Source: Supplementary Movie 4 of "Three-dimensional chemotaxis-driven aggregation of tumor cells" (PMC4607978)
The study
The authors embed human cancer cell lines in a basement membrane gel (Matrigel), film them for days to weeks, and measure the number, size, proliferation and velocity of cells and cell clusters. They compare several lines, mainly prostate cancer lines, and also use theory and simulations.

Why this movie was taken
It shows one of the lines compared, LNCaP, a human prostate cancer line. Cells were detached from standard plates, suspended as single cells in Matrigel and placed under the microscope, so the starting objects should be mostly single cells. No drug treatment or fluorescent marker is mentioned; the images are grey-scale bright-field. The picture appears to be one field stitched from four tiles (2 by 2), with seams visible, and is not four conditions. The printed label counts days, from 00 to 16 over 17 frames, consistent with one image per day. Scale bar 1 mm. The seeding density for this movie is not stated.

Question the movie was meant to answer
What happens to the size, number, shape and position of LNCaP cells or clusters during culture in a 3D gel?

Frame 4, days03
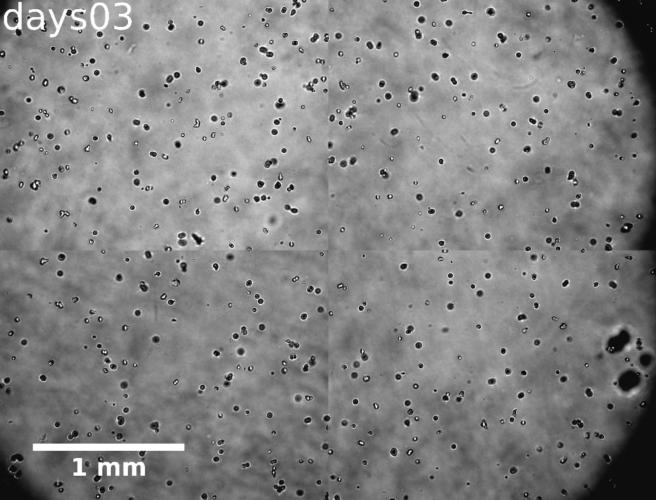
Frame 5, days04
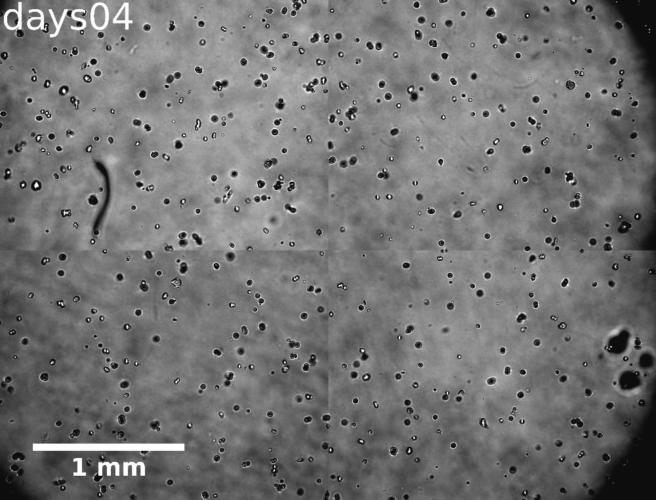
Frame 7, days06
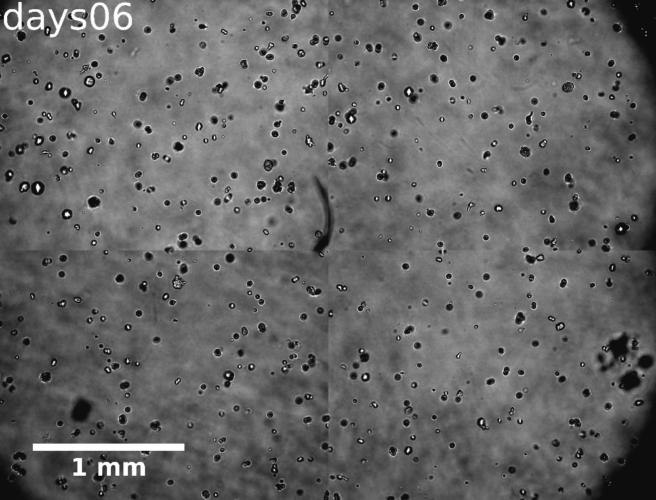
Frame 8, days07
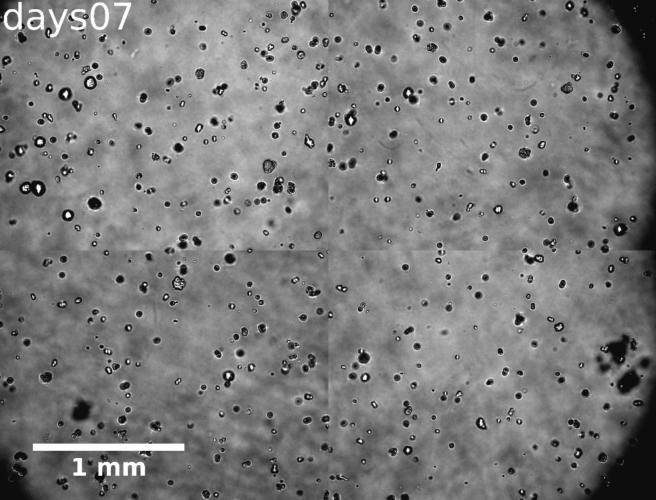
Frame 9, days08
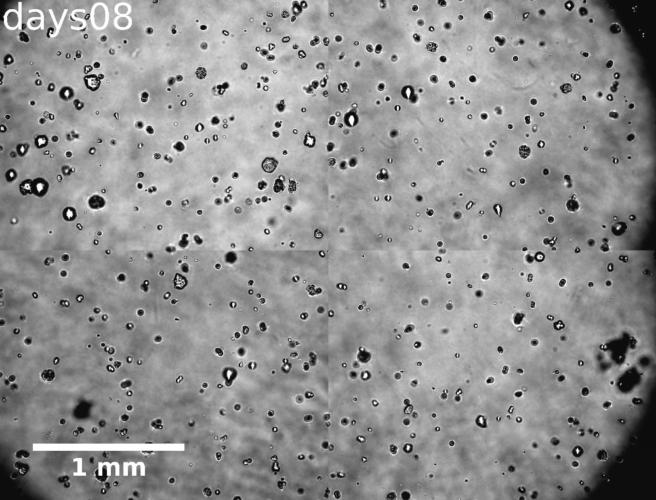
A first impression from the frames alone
Early leaders stop growing and are overtaken, so the dormant group also gains members after multicellular growth. Seen: the bright-centred body is among the largest in its area around days 4-7, then looks nearly the same width from about day 8 to day 16 while neighbours of similar or smaller size grow to two or more times its width. The dark body enlarges from day 3 to about day 8, then stays the same or shrinks slightly and becomes angular. The notes treat divergence mainly as growing founders versus founders that never grew. These cases suggest a second fate: a cluster proliferates for about a week and then arrests. Inference: clone exhaustion, loss of cycling progenitors, balanced division and death, local competition with fast neighbours, or entry into dormancy. A change of focus could hide slow growth in the blurred bright body but explains the in-focus dark body less well.

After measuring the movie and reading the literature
Some small tumour clusters nearly stop growing
In a gel seeded with prostate cancer cells, a few small clusters (4 of 22 well-separated ones measured) enlarge for about a week and then hardly change, while most others keep growing; of the two examples first pointed out, one never stopped and the other only slowed strongly.

The claim was that some LNCaP clusters grow for a week, then stop and are overtaken. Arrest itself cannot be tested here: there is no depth, cell-cycle or death marker. What can be tested is width, and there the claim shrinks.

Neither of the two named bodies stops fully. The bright-centred one widened from 98 um on day 8 to 129 um on day 13 with a sharp rim, about 2.3-fold in volume; its last three frames are blurred. It slowed and fell from 8th to 19th of 37 in size, so it was overtaken. The dark one is a near-plateau: 66 um on day 8, 77 um on day 16, in focus throughout, lobed at the end, never shrinking. It was already among the smallest grown clusters by days 7-9, so it was no leader.

Across the field, 12 of 39 clusters that had grown seemed to plateau. Once touching and irregular objects are removed, 4 of 22 do, and by eye only two are convincing single bodies; 16 of 22 widened by at least half. The counts are similar at two other thresholds (3 of 19 each). Fast growers of similar day 7-9 width are measured by the same method, so plateaus are not a failure of detection.

In DU145, 24 of 58 cleaned clusters plateau, so the behaviour is neither rare nor special to LNCaP. LNCaP late growth fits two groups somewhat better than one, DU145 fits one, but the stalled LNCaP group has only three or four members and the preference nearly vanishes in one uncleaned analysis.

Several results go against 'leaders stop'. Size rank on days 7-9 predicts final rank well (0.78-0.83), and smaller clusters tend to be those that later grow less (0.40-0.50). Slow clones staying slow explains much of the pattern. Distance to large neighbours did not separate slow from fast clusters, but slow ones were nearer and the test is weak, so competition stays open. A universal size limit is unlikely, since neighbours exceed 200 um. Unequal proliferation of founders is my best explanation, untested; death or turnover remains possible.

The paper reports only that LNCaP forms clusters without aggregating; all four figures and the experimental supplement page show no LNCaP growth data. Unequal growth of individual organoids in Matrigel (PMC8956720) and a late LNCaP colony plateau (PMC3434144) are known. This is a small new case of a known kind.

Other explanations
1. Slowing, not arrest: near certain for the bright body; also possible for the dark body (0.09 doublings/day, not zero).
2. Always-slow clones rather than a late stop (about 35%, overlaps the best explanation): supported by size-growth correlation 0.40-0.50 and by day 7-9 rank predicting final rank (0.78-0.83 cleaned). Against: (406,449) and (557,326) go from about 0.3 to about 0 doublings/day.
3. Touching neighbours or segmentation: explains most of the uncleaned plateaus (12 of 39 fell to 4 of 22); not the two convincing bodies.
4. Focus or lens optics: affects the bright body on days 14-16; unlikely for the dark body. Growth in depth alone not excluded.
5. Local competition with large neighbours: not detected (median 481 um for slow, 666 um for fast, p = 0.31, n = 17 and 19). The direction is the one competition would give and the test is underpowered and used uncleaned objects, so it remains open (about 20%). The dark body has no grown cluster within 500 um; the bright body has two that became large.
6. Hypoxia or matrix stress setting a size limit: unlikely alone in LNCaP, since neighbours pass 200 um.
7. Well-wide fall in proliferation (paper's PC3 bulk data): does not explain neighbours still at about 0.5 doublings/day over days 8-16. It might contribute in the denser DU145 well.
8. Death, shedding or turnover: open. The dark body's late lobed outline and fragments beside some DU145 plateau clusters fit loss of cells.
9. Identity swap: unlikely, followed daily with little movement.

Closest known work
Nearest: PMC8956720 (opened), individual mouse and patient colorectal organoids tracked in Matrigel over 48 h; growth is heterogeneous within a culture and falls above about 308 um. Same: per-object unequal growth in Matrigel. Differs: other cell type, 48 h, slow-down in large objects.
PMC3434144 (opened): single LNCaP cells in PEG gels form colonies up to 200 um; size rises days 7-21 then is constant; discusses quiescence at a critical size. Same: line, plateau. Differs: population-level, later, larger.
PMC3935944 (opened): holo-, mero- and paraclones of DU145; in keratinocytes meroclones have limited proliferation; colony form does not reveal origin in cancer lines; notes LNCaP clumping. Same: unequal clones in a prostate line. Differs: 2D.
PMC2645686 (opened): solid stress in agarose suppresses division and raises death. Differs: mechanical limit.
PMC13081089 (opened): LNCaP spheroids in Matrigel, no per-spheroid tracking in the passages read.
Left as new: only the 16-day per-cluster record, with a week-8 near-plateau of a few small LNCaP clusters beside fast growers.

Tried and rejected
Full arrest of the bright body: rejected at four thresholds. Shrinkage of the dark body: rejected. Dark body as an early leader: rejected (rank about 35 of 37 on days 7-9). My own first plateau count of 12 of 39: cut to 4 of 22 by cleaning. General overtaking of leaders: rejected, mid-to-late rank correlation 0.78-0.83 in cleaned LNCaP, although day 3-5 size predicts final size only weakly, 0.40. LNCaP-specific arrest: rejected, more frequent in DU145. Effect of distance to large neighbours: not detected, underpowered. Objects in the dark field border gave false plateaus and were excluded.

